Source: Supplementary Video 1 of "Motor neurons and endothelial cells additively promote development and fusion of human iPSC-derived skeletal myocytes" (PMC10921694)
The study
The authors grow skeletal myocytes made from human induced pluripotent stem cells (line Penn123i-SV20) alone, with human iPSC-derived motor neurons, with human umbilical vein endothelial cells, or with both, and compare the muscle cells' shape, gene expression and secreted factors.

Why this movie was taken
It shows the muscle plus motor neuron group (MYO + MN), without endothelial cells, at 21 days in vitro. Muscle progenitors were first differentiated for 7 days into myotubes, motor neurons were then plated on top, and the culture was kept 7 days in coculture medium and 7 more in triculture medium. A single grey panel, apparently transmitted light with no fluorescent marker; the paper does not describe how it was filmed. No stimulation is mentioned. No clock or scale bar is visible in the first and last frames; frame interval and magnification are not stated.

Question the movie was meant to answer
Do the myofibers in this culture show any movement of their own, and if so, where and with what timing?

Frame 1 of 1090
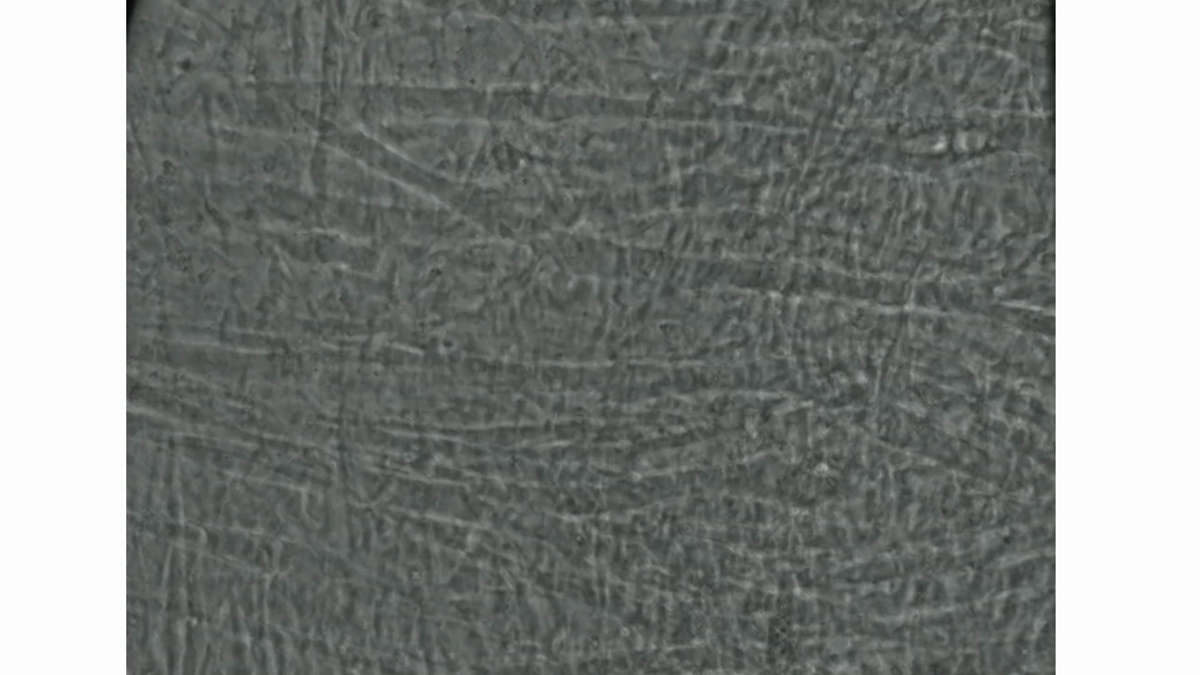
The culture is a layer of human iPSC-derived myotubes, multinucleated cells made by fusion of muscle progenitors, on which motor neurons have grown for two weeks. In mature muscle, a motor axon releases acetylcholine, the fibre's receptors depolarise its membrane, calcium leaves the sarcoplasmic reticulum, and myosin pulls on actin to shorten the fibre. Cultured myotubes can also fire without nerve input, so any twitching here would show working excitation-contraction coupling but would not by itself prove that neurons drive it. With no stimulation mentioned, the movie asks whether fibres move on their own, which ones, and whether they move together.

At this moment the myotubes form long, roughly parallel cables spanning much of the field, their edges visible by refraction alone, with some crossing obliquely. This partial alignment suggests fusion and elongation are well advanced, and a fibre that shortens should tug on those it touches or crosses. Between and over them lies a dense mat of smaller cells and processes, probably unfused progenitors and neurites, though neurons cannot be identified without a marker. Sarcomere striations are not resolved. A single frame cannot tell resting fibres from contracting ones, so this serves as the positional reference for later movement.

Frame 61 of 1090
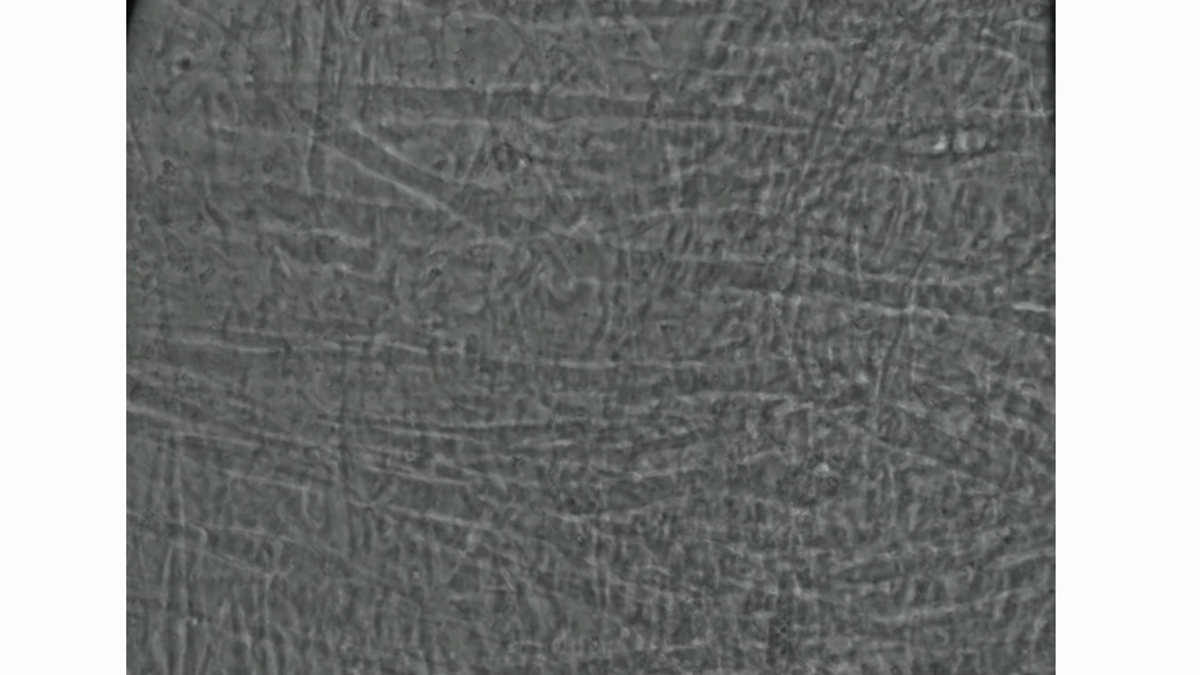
Two separate sets of myotubes contract and relax on their own here. The first is the long central cable with the fibres just below it. A small dark body beside it is pulled along the cable's axis and drawn into paired bars by frame 21, partly back by 31, compact again at 41 to 51, and pulled again by 61. The second is an arc in which the oblique myotube continues into, or is attached to, the broad myotube across the centre. It starts shortened, lengthens until about frame 27, shortens abruptly at 29, and lengthens again through 61.

In both sets the abrupt phase pulls tissue together and the stepwise phase lets it back. That fits quick calcium-triggered actomyosin force, then slower calcium reuptake and recoil of stretched attachments. At frames 21 and 61 the cable is shortened while the arc is lengthening, so one strong fibre dragging everything does not explain both. The refractile cell and the layer well below hold still, which excludes stage drift. Each picture repeats for about six to eight frames, so onsets are known only that finely. Nothing yet shows what triggers either set.

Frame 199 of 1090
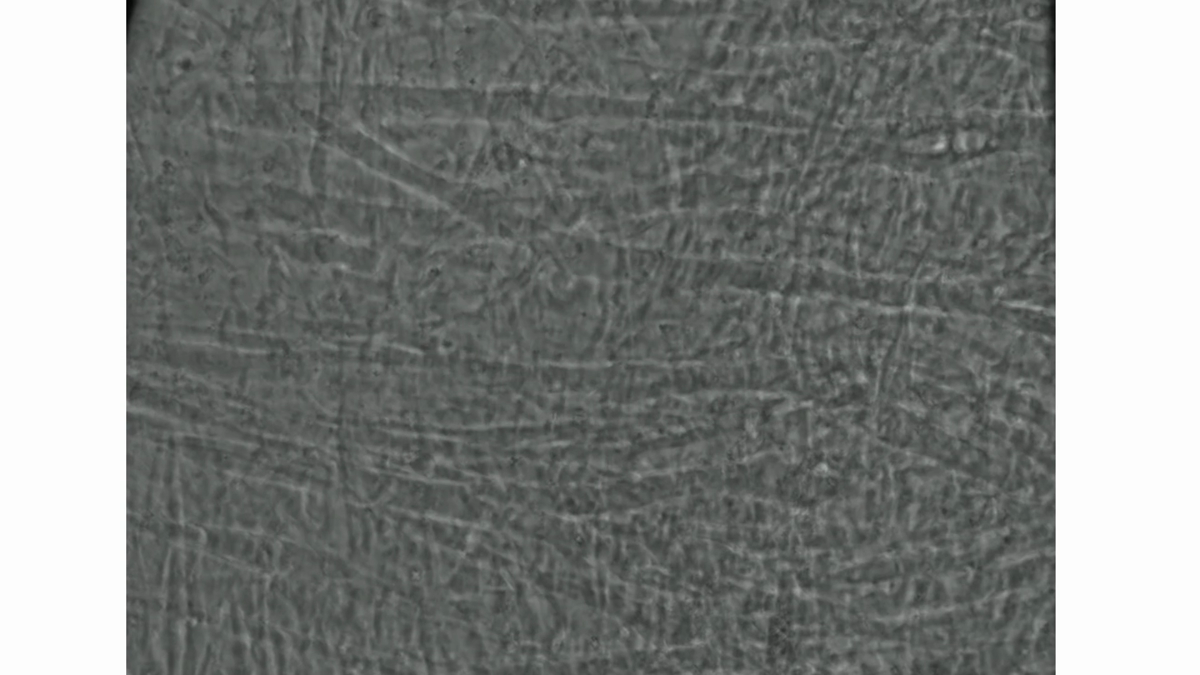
Both sets of myotubes go on twitching, and the central cable is already close to regular. The cable and the fibres just below it shorten at about frames 89, 129 and 169, roughly 40 frames apart, and each time relax over three or four successive pictures. The small body beside the cable is paired at 107, 130 and 176, partly returned at 153, and compact at 84 and 199. Return to the same place each time fits repeated calcium release and reuptake with elastic recoil, not a crawling cell or slow remodelling.

The oblique-to-broad arc shortens at about 67, 129, 163 and 195, with less even spacing. After 67 it lengthens in ever smaller steps until about 127, as slow recoil of a stretched attachment would. Its two ends approach each other and its sagging middle straightens, which marks this phase as shortening. The oblique part moves by roughly a tenth of the fibre's width. The two sets shorten together at 129 but not at the other onsets, so a single coincidence is weak evidence for shared drive. The refractile cell and the layer further below stay still, so force remains local.

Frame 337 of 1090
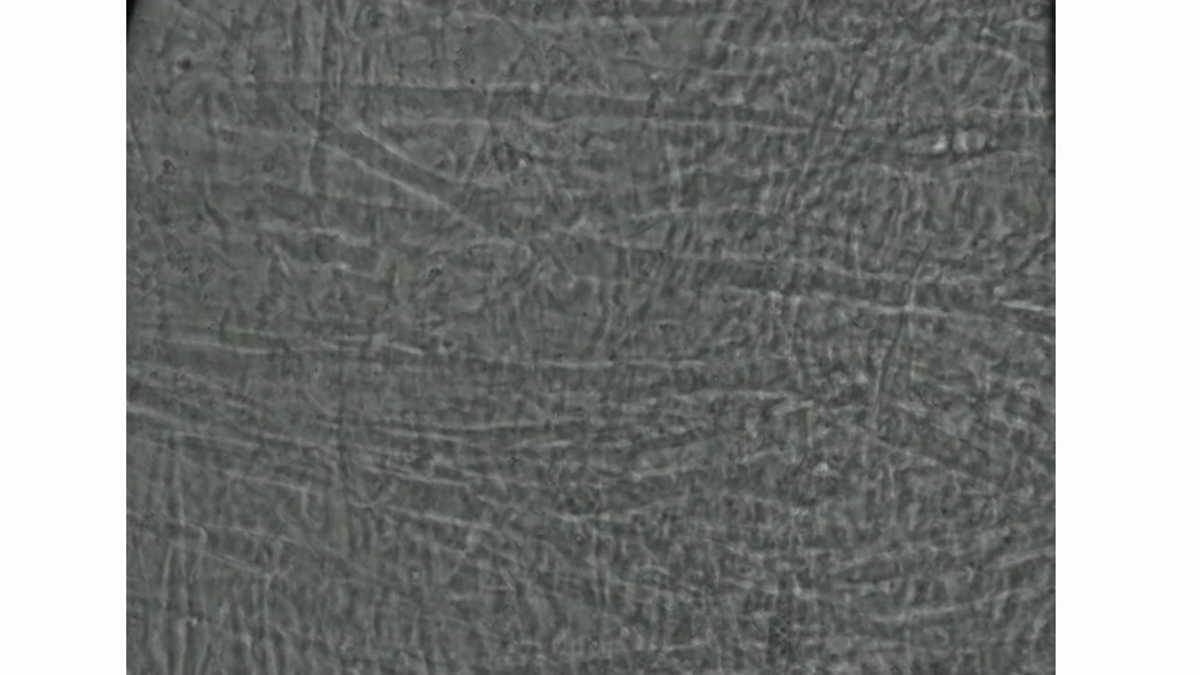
The central cable keeps a regular beat, shortening at about frames 201, 239, 279 and 309 from an unchanged resting position. The body beside it is compact at 199, drawn into paired bars at 245, 291 and 314, and compact again at 337. It changes with the cable and with the fibres just below, which move together by about the same distance, so its outline reports real strain and not only focus. Separate twitches of this kind, each relaxing over a few pictures, argue against lasting contracture.

The oblique-to-broad arc shortens on its own schedule, at about 227, around 282 and at 323, after completing by 201 the shortening begun at 195. Between 227 and 279 it lengthens for about 50 frames while the cable twitches at 239, so the cable's contraction does not force the arc's. Their onsets come close together near 201 and 280, which two unrelated rhythms would also do from time to time. The attachments of both sets bear the load without detaching. Separate timing fits either separate motor axons or each fibre's own membrane excitability, and this movie cannot tell them apart.

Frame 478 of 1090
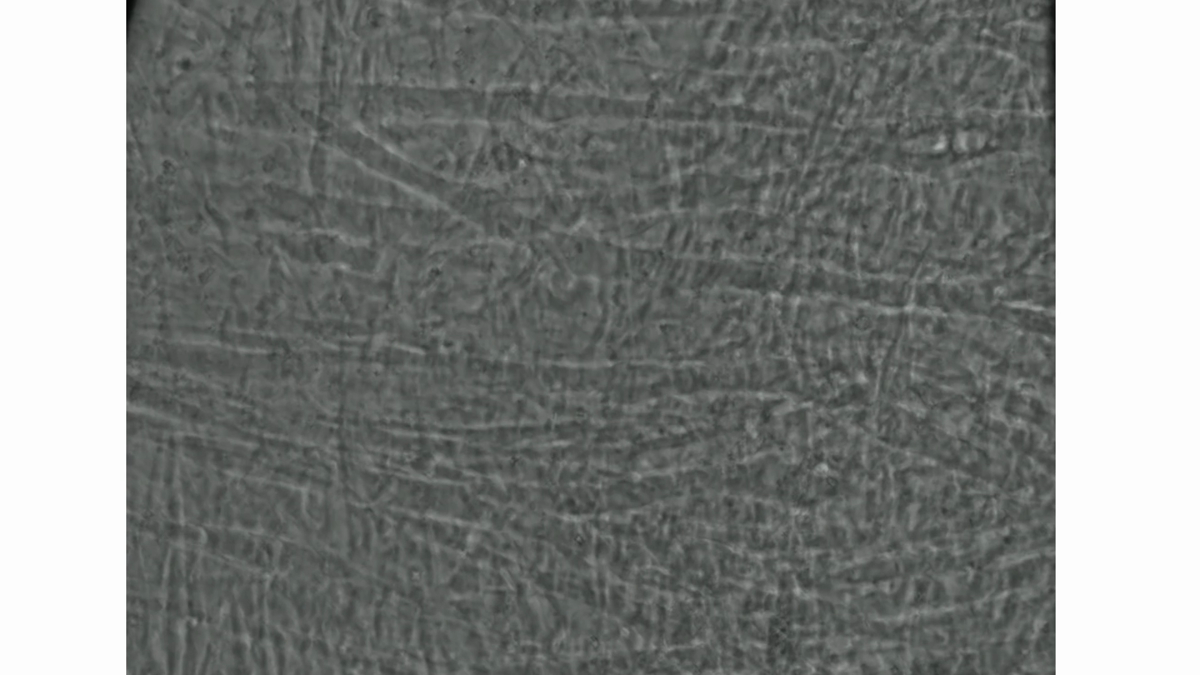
The central cable keeps beating through this interval, with no quiet spell. It and the fibres just below shorten at about frames 349, 379, 415 and 449, some 30 to 36 frames apart, and another shortening is starting at 478. Each shortened state has largely reversed within 20 to 30 frames. This supports twitches with prompt calcium reuptake over a contraction held for a long time.

The oblique-to-broad arc shortens at about 355, 393 and 449, so it coincides with the cable at 449, follows it closely at 355, and falls between the cable's beats at 393. From 393 to about 435 it lengthens in shrinking steps while the cable contracts at 415. A shared trigger for every event is therefore unlikely, although both sets are active throughout. A weaker, slower displacement also appears in the layer far beyond the refractile cell, building up to about frame 400 and then reversing; it is tiny and could be a fibre outside the view. The resting arrangement is unchanged, so repeated activity causes neither visible fatigue nor loss of attachment.

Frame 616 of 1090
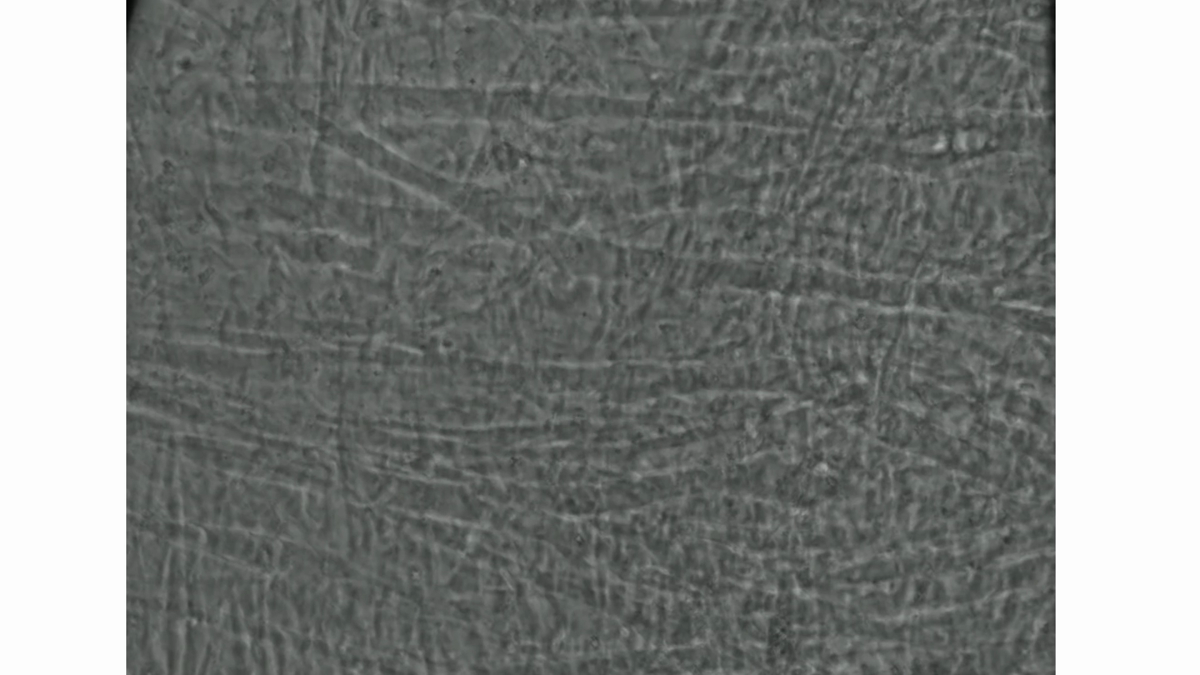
The central cable continues at the same pace, shortening at about frames 483, 517, 551 and 591 and relaxing nearly fully in between. The body beside it is paired at 524, 570 and 593 and compact at 547 and 616, as expected if it rides on the cable. Steady spacing and unchanged size suggest that calcium handling and attachments are keeping up.

The arc behaves differently. It shortens around 480 and 528, then pauses for about 80 frames, its longest gap so far, before shortening abruptly at 611. Through that pause the oblique part keeps sliding back and the broad part keeps sinking toward its slack position, in steps that get smaller up to about 595. So in its shorter cycles the arc is re-activated before it has fully lengthened. Such a long tail fits slow recoil of stretched cells and matrix after the active force has ended, though slow calcium removal could add to it. The cable twitches at 551 and 591 during the arc's pause, which is strong evidence that the two sets are triggered separately. Whether the triggers are axons or the fibres themselves remains open.

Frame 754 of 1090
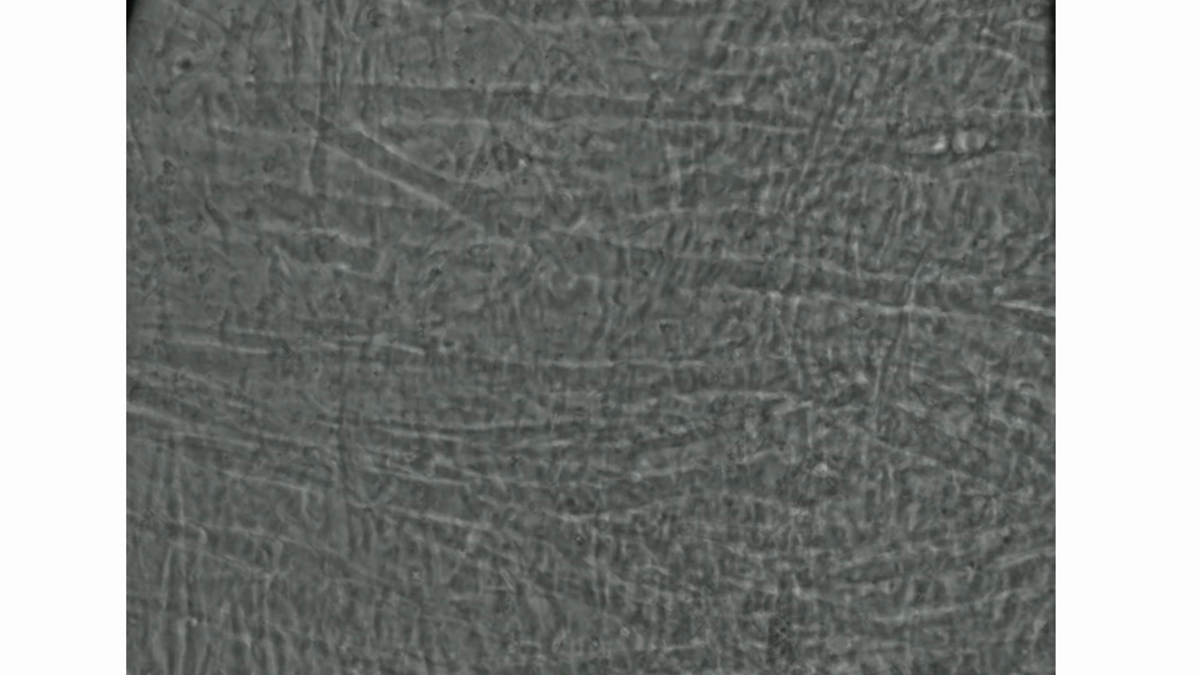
The cable and the fibres just below it twitch again at about frames 623, 657 and 691. The body beside the cable follows, paired at 639, 662 and 708 and compact at 616 and 685. Its next shortening appears at 741, directly after one picture repeated from about 723 to 739. A beat was due near 727, so the movement probably began during that gap and its apparent delay belongs to the recording. The cable therefore probably never stopped beating.

The oblique-to-broad arc shortens around 640, at 691 and at 749. It coincides with the cable at 691, while its other two events fall between cable beats, and it lengthens in steps for several tens of frames after each. At 754 the arc is still strongly shortened while the cable is most of the way back to rest, so the two sets can be in opposite states at once. Return to the same positions this late argues that force production, calcium reuptake and attachments are all holding up. The distant refractile cell and the far lower layer stay still, so neither contraction spreads across the field.

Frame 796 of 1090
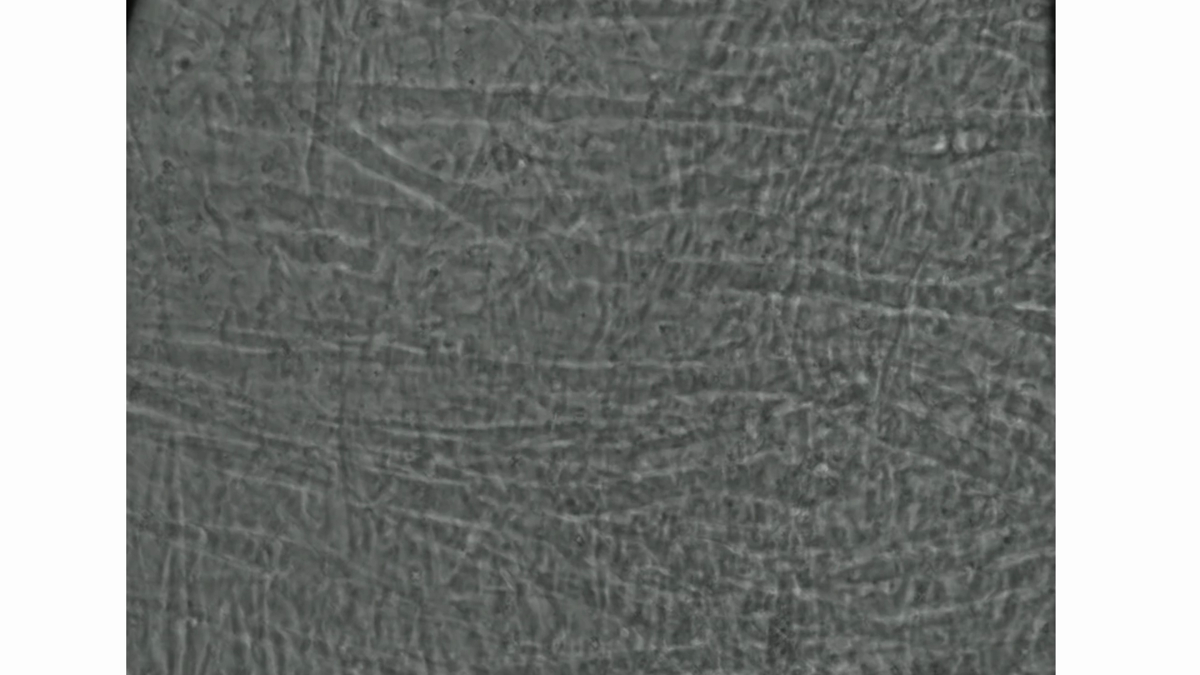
The broad and oblique myotubes are relaxing here. Their arc is near peak shortening at 755 and lengthens in steps until about 789. At 789 and 796 the broad myotube's upper edge looks longer and the curl between it and the oblique part loses its rounded outline because the arc has gone slack: its middle sinks and its ends move apart. The slowing approach to that position fits passive recoil after calcium has returned to the sarcoplasmic reticulum.

The central cable runs through its own cycle meanwhile. It shortens at about 761, holds the small body beside it in paired bars until about 775, relaxes so that the body is compact at 789, and begins shortening again at 795. The 34-frame spacing matches its usual beat, so this is one ordinary twitch and relaxation and not a long held contraction. Because the cable starts a new twitch while the arc is still slack, the two sets are separately activated, by different axons or by each fibre's own excitability. The refractile cell stays put, which again argues against stage drift.

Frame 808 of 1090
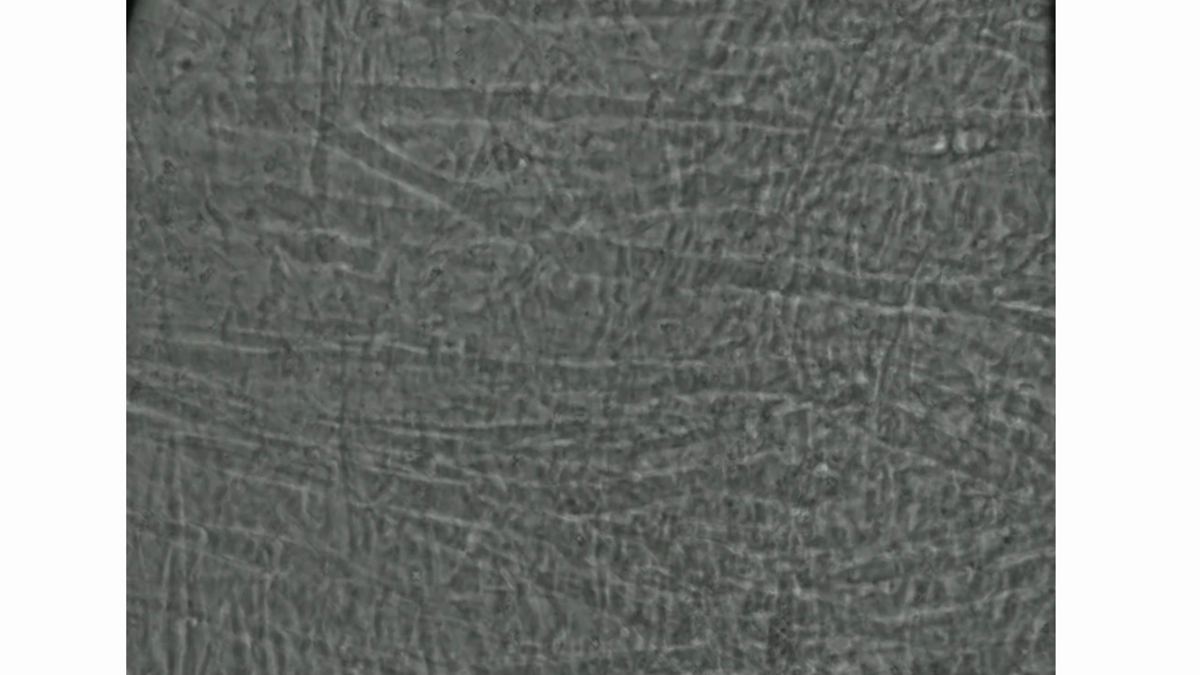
The arc of broad and oblique myotubes begins a new shortening here. It is slack through frame 801, and in the next picture, at 803, it has moved part of the way in: the oblique part is pulled toward the broad one, the broad part lifts, its band looks continuous, and the curl between them is rounded again. It holds that partly shortened position to 808. Both arms and the curl change in the same picture, as expected if the arc pulls as one fibre or as fibres joined end to end.

The central cable completes its own contraction at the same time. Its small body, already drawn out at 796, is fully paired at 803 and stays so, which reports the beat that began at 795. The cable thus started one picture ahead of the arc, and a close sequence like this could be chance, a mechanical nudge, or loosely linked drive. One event cannot decide. Abrupt inward movement fits actomyosin force rising soon after calcium release, although neither calcium nor motor neuron firing is recorded.

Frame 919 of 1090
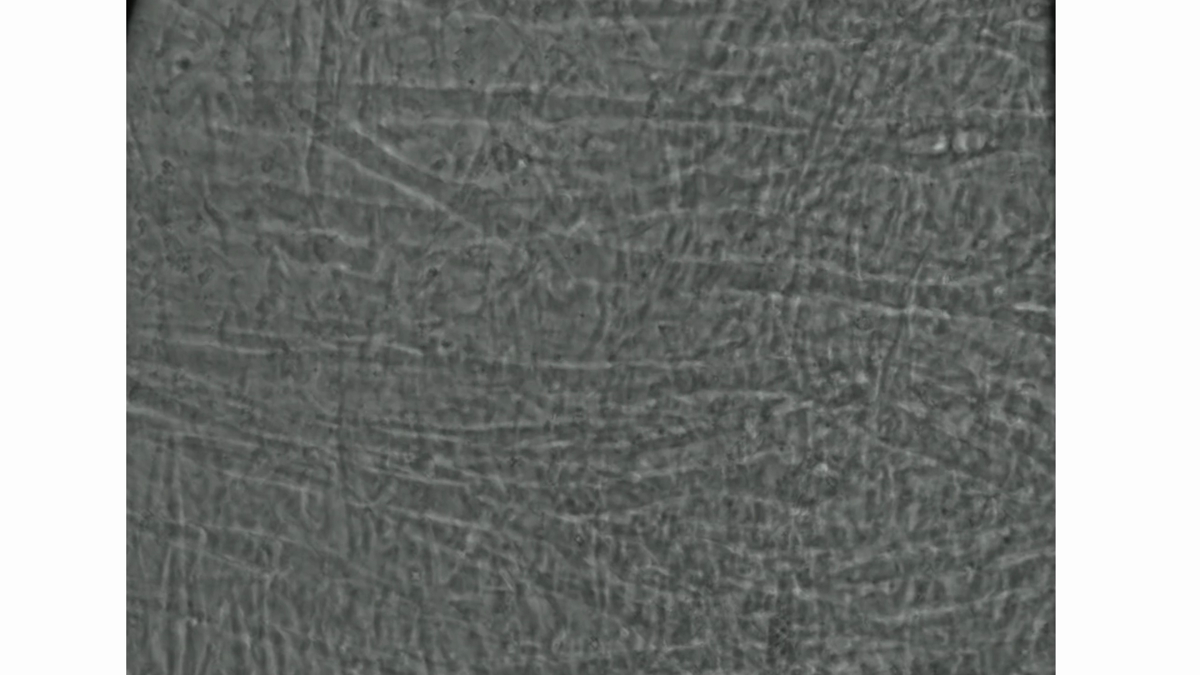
The arc shortens repeatedly and ends this interval slack. Its current contraction peaks at about 809 to 815, it lengthens in steps, shortens again at 841, and is re-activated around 873 before it has let go very far. From about 885 it lengthens for the rest of the interval. At 919 the broad myotube's long upper edge and the distorted curl therefore mark relaxation, while the rounded curl near 882 marks the shortened state. Re-activation before full return would hold tension longer, as when twitches begin to sum.

The central cable keeps time separately, shortening at about 833, 867 and 899. The body beside it is paired at 845 and 901 and compact at 863 and 919, being partly returned at 827 and 882. Each state of the cable occurs with different states of the arc, which favours two separately activated sets over one pulling everything. At 919 both are close to rest. The distant refractile cell and the far lower layer do not move. Either separate motor axons or each fibre's own excitability could produce this independence.

